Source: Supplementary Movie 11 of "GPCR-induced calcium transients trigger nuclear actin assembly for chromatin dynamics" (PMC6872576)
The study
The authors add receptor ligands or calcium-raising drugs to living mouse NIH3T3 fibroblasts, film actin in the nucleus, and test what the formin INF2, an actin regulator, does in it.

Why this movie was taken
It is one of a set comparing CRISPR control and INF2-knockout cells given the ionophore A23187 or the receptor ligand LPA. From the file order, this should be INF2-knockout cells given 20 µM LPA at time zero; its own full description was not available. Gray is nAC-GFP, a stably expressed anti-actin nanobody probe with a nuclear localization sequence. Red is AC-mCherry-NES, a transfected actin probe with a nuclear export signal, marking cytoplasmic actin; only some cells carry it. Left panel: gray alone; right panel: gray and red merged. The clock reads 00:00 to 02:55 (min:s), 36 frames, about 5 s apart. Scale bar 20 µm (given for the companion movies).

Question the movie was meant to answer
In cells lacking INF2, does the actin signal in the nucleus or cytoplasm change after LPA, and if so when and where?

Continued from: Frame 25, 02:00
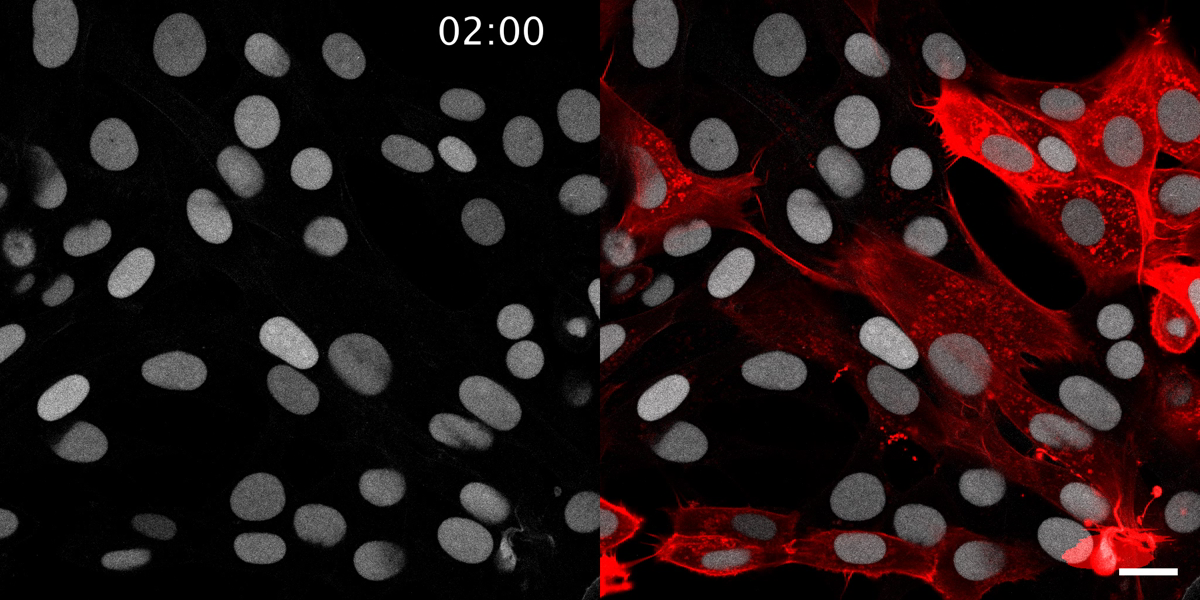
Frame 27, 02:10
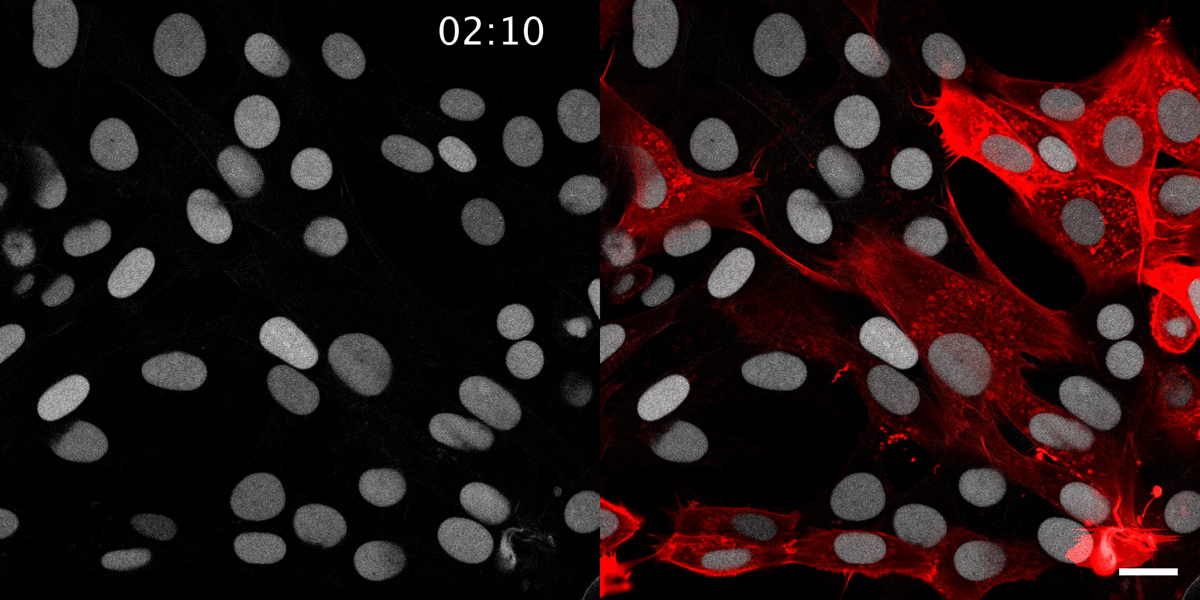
The fibroblasts remain without a visible nuclear or perinuclear actin burst, now about 2 min after the probable LPA arrival. nAC-GFP builds no rim or filament network, and the faint streak noted at 02:00 has not grown into one, so it gives no evidence of nuclear assembly.

The large central nucleus helps settle the earlier question about its envelope. Over these 10 s, the AC-mCherry-NES overlap weakens and nAC-GFP becomes more even across it, while its outline holds and no nAC-GFP spills into the cytoplasm. A rupture would be expected to leak the probe and to reseal more slowly. The plane therefore probably grazed the nucleus and has moved back toward its middle, since one-sided shading also lessens in some other nuclei.

AC-mCherry-NES puncta persist around the nuclei without gathering into a ring. Fibre bundles and the borders of the gaps hold their positions, so LPA has still produced no measurable contraction.

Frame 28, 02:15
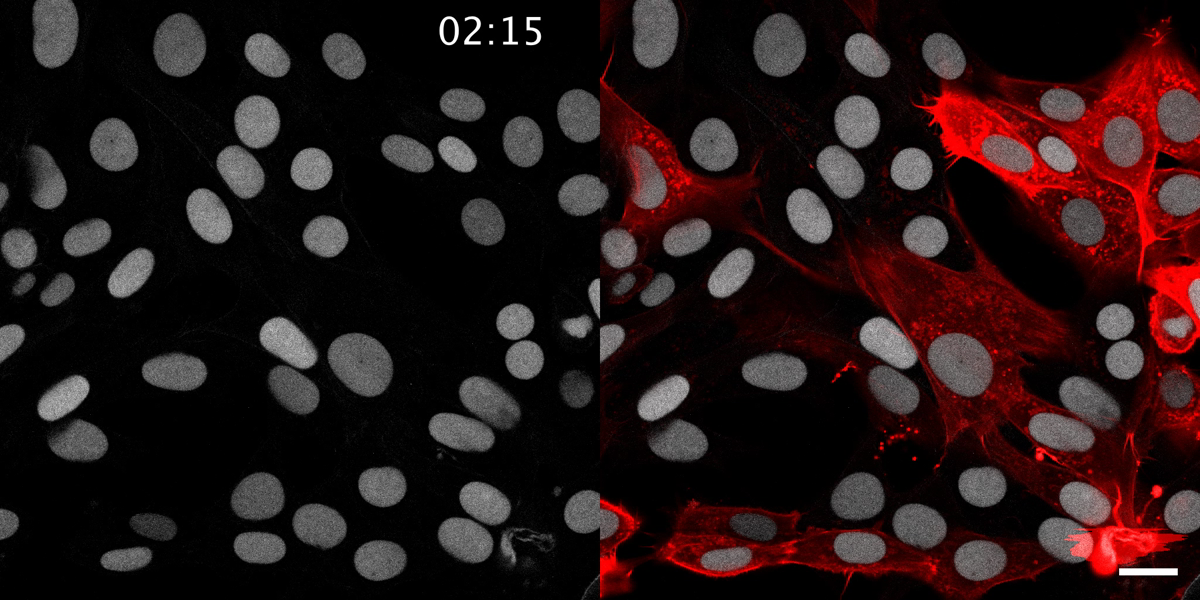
The fibroblasts still show no nuclear or perinuclear actin burst, about 125 s after the probable LPA arrival. nAC-GFP becomes more even in many nuclei, including the large central one, where the remaining AC-mCherry-NES overlap clears. That completes the recovery seen at 02:10 and further supports an intact envelope briefly grazed by the focal plane.

Two overlapping nuclei below the central cell respond in opposite ways: one loses its mottled patch while its neighbour gains shading at one end. LPA would hardly drive opposite changes in adjacent nuclei within 5 s, so they probably sit at different heights, with the plane leaving one nucleus's margin and meeting the other's.

In the central cell, the actin bundle along the large gap dims and puncta become less distinct, while a fibre along the opposite border sharpens. RhoA could bundle actin there, but the simultaneous changes favour focus. The gap keeps its shape, so neither disassembly nor contraction is evident.

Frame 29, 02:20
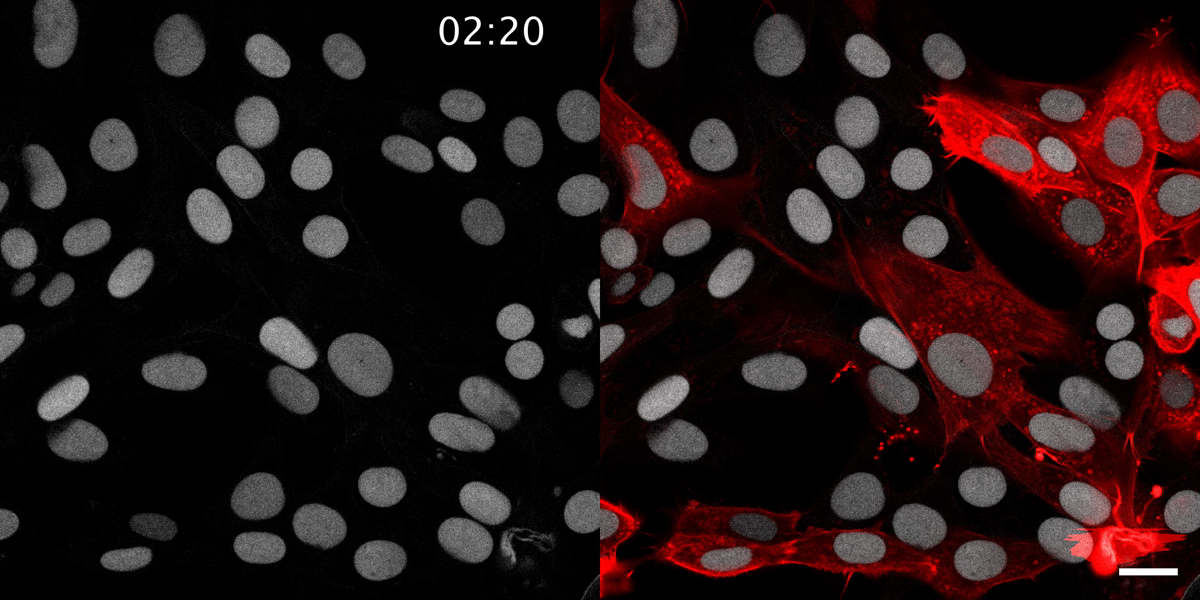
The fibroblasts still assemble no nuclear or perinuclear actin burst, about 130 s after the probable LPA arrival. nAC-GFP stays even within steady nuclear outlines, and AC-mCherry-NES gathers into no ring.

The brightest spread cell and its neighbours show crisper fibres, a shorter, comb-like edge fringe, and short bundles near the dim nucleus. LPA-driven RhoA could bundle actin and pull in spikes, but the faint extra nucleus reappears at the same moment, and shading evens in a nucleus on the opposite side of the field. This is the third appearance of the combination seen at 00:15 and 01:35. A reversible pattern that comes and goes with an out-of-plane nucleus fits focus oscillation, not progressive RhoA signalling.

The fan-like lamella dims as the short bundles return, as expected if the plane has risen from the cell base into upper fibres. Some puncta around the dim nucleus persist, so the puncta probably span several heights. The gap borders hold, so contraction remains undetected.

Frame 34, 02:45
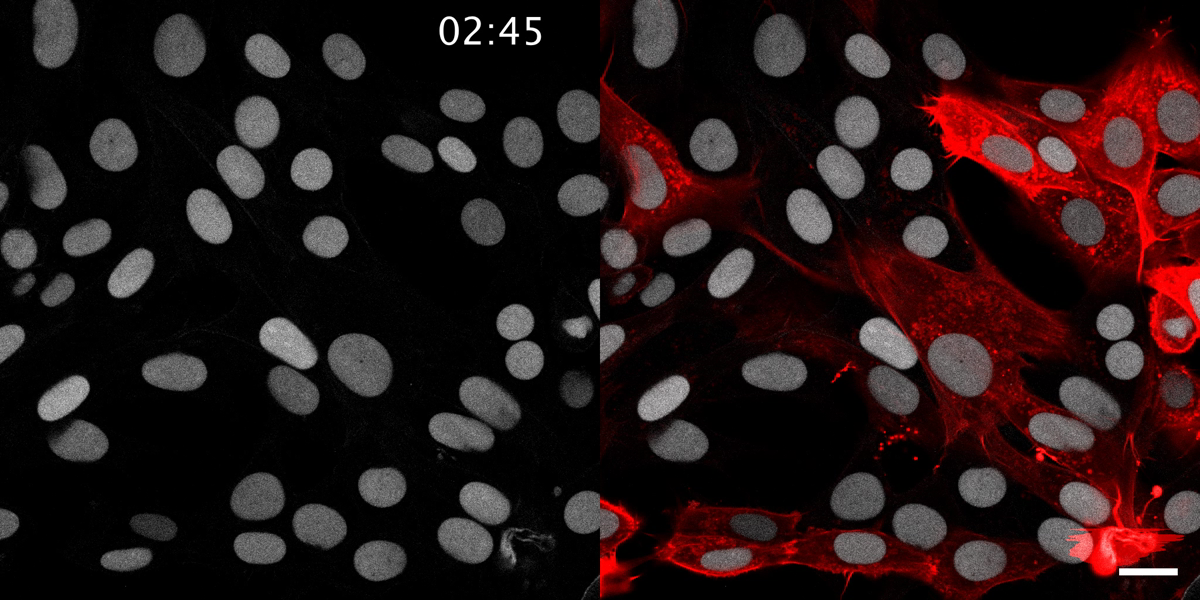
The fibroblasts still assemble no visible nuclear or perinuclear actin, now about 155 s after the probable LPA arrival, or 165 s if LPA was added at time zero. Either timing puts them well past the usual first calcium peak, so uncertainty about the start no longer easily explains the missing burst. In the companion control movie, nuclear filaments had already formed and largely dissolved by this time. nAC-GFP stays even inside steady nuclear outlines throughout, and AC-mCherry-NES gathers into no ring around the spread cells' nuclei.

The crisper fibres of 02:20 do not develop into lasting bundling. Over these 25 s the faint extra nucleus fades steadily while spread margins slowly regain signal, as a plane settling back toward the substrate would produce. The edge spikes, junctional actin and gap borders hold, so RhoA-driven contraction remains undetected, though it may need longer than this movie covers.

The result fits a need for INF2 in the burst, but without a calcium reading, failed LPA signalling in these cells remains possible.

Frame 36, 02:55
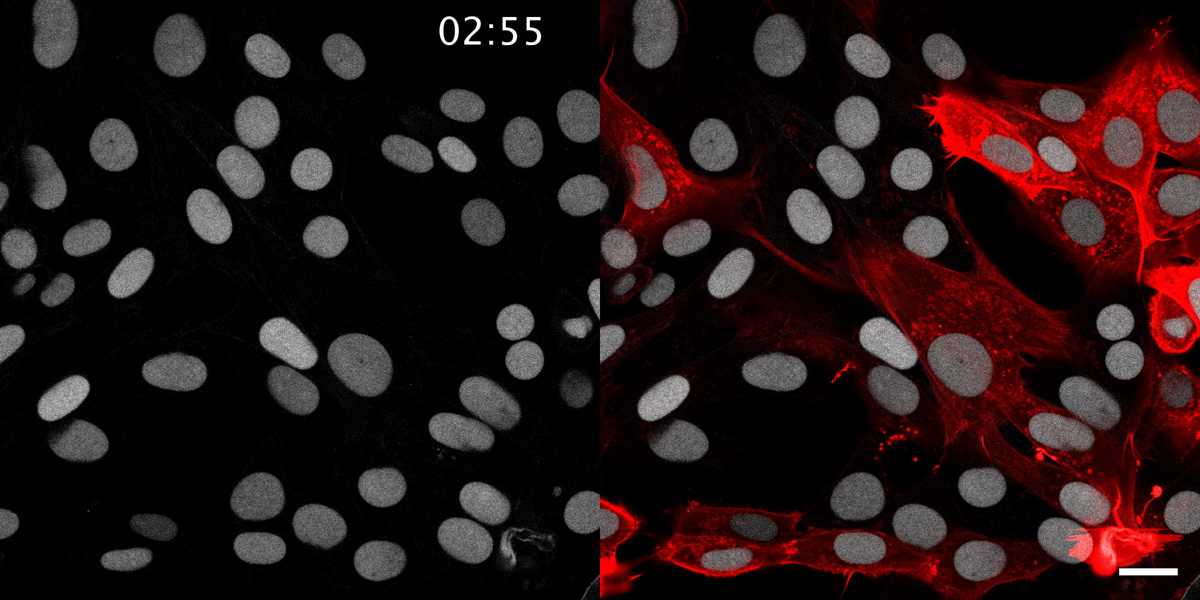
The fibroblasts end the movie with both actin pools essentially as they began it, about 165 s after the probable LPA arrival. nAC-GFP stays even in the nuclei, and the small dark spot in the large central nucleus, probably a structure that excludes the probe, persists without filaments gathering around it. The nuclear interior therefore shows no large-scale actin reorganisation. AC-mCherry-NES forms no perinuclear ring. Puncta in the central cell and fibres beside the gap vary only slightly, no more than in earlier focus fluctuations. Edge spikes and borders have moved no more than about 0.5 µm relative to the nuclei, so contraction is still not measurable.

For the question asked, no LPA-linked change in nuclear or cytoplasmic actin was visible at any 5 s step. In the companion CRISPR-control movie, by contrast, LPA gives at least six nuclei rims or fine filaments from about 00:15, which fade over the next two minutes, although many others stay even. If these are INF2-knockout cells, the contrast supports INF2 being needed for the burst, while the standing fibres, spikes and edges persist without it. Evidence of a calcium rise here would still be needed to exclude failed signalling; slower RhoA effects remain untested.

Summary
These fibroblasts keep actin in two compartments. nAC-GFP reports the nuclear pool and AC-mCherry-NES the cytoplasmic pool of stress fibres, edges and puncta. In other work, LPA receptors act through Gq to raise calcium, which activates INF2 at the ER and nuclear envelope and produces a brief actin burst (PMC5140269, PMC11549082); G12/13–RhoA drives slower contraction.

At 00:00 both pools are already established: nuclei evenly filled, cytoplasmic fibres and spikes present. By 00:10 three compact or rounded, probably weakly attached cells have washed away and the field has shifted about 5 µm, perhaps as LPA arrived. From 00:15 to 01:55 no nuclear filaments or perinuclear ring appear. At 00:15, 01:35 and 02:20, upper fibres and a faint extra nucleus appear while thin lamellae fade; at 02:00–02:10 the reverse happens, with bright lamellae, more puncta and shaded nuclei. Specks left by a detached cell dim and brighten with these lamellae at most of the shifts, so focus moving up from and down to the cell base explains the pattern, although brief small actin changes cannot be wholly excluded. Cell borders and gaps hold to the end within about 0.5 µm, so contraction is not evident, and the standing cytoskeleton persists, probably maintained by other formins and Arp2/3.

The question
No convincing LPA-linked change appears in either compartment, so there is no response time or place to report. Compared with 00:00, frames 00:40, 01:40 and 02:55 show even nAC-GFP and no AC-mCherry-NES ring. Frames 02:00–02:10 differ most, but their scattered shading, bright lamellae and extra puncta reverse by 02:20 and fit a lower focal plane.

The companion movies show what a response looks like. In CRISPR-control cells, LPA gives at least six nuclei rims or fine filaments from about 00:15, largely gone by 02:25, though many nuclei stay even. In a movie of NIH3T3 cells not described as edited, filaments appear by 00:08 as cytoplasmic actin shifts from edges and fibres to a diffuse pattern, then recovers. Neither change occurs here. The contrast supports a need for INF2, yet genotype and treatment are inferred from file order, it compares single fields, and calcium is not measured. Faint or short-lived filaments, and responses after 02:55, could be missed.

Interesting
1. Two small, round, similarly bright nuclei lie side by side near the gap, and neither forms filaments. They may be recent daughters. In other work, nuclear actin assembles transiently at mitotic exit (PMC10885181), so INF2-independent assembly could be tested here. Confidence is low; follow divisions with a cell-cycle reporter and nAC-GFP in both genotypes.

2. AC-mCherry-NES puncta cluster around nuclei in several cells from the start, and more come into view when the plane is near the cell base. They could be actin on endosomes or Golgi carriers, or probe aggregates. Their presence is certain, their identity is not. Co-image Rab5, Rab7 and Golgi markers, test Arp2/3 inhibition, and compare phalloidin staining in untransfected cells.

3. Compact cells detach by 00:10, and one leaves AC-mCherry-NES specks that remain at 02:55. Loose cells also wash off at 00:10 in the control LPA movie, which favours flow from the addition over a genotype effect. The specks may be torn adhesions or retraction fibres, and high probe expression may weaken attachment. I am fairly sure of the detachment but less sure of the cause. Compare vehicle addition, expression levels, viability dye and paxillin labelling.

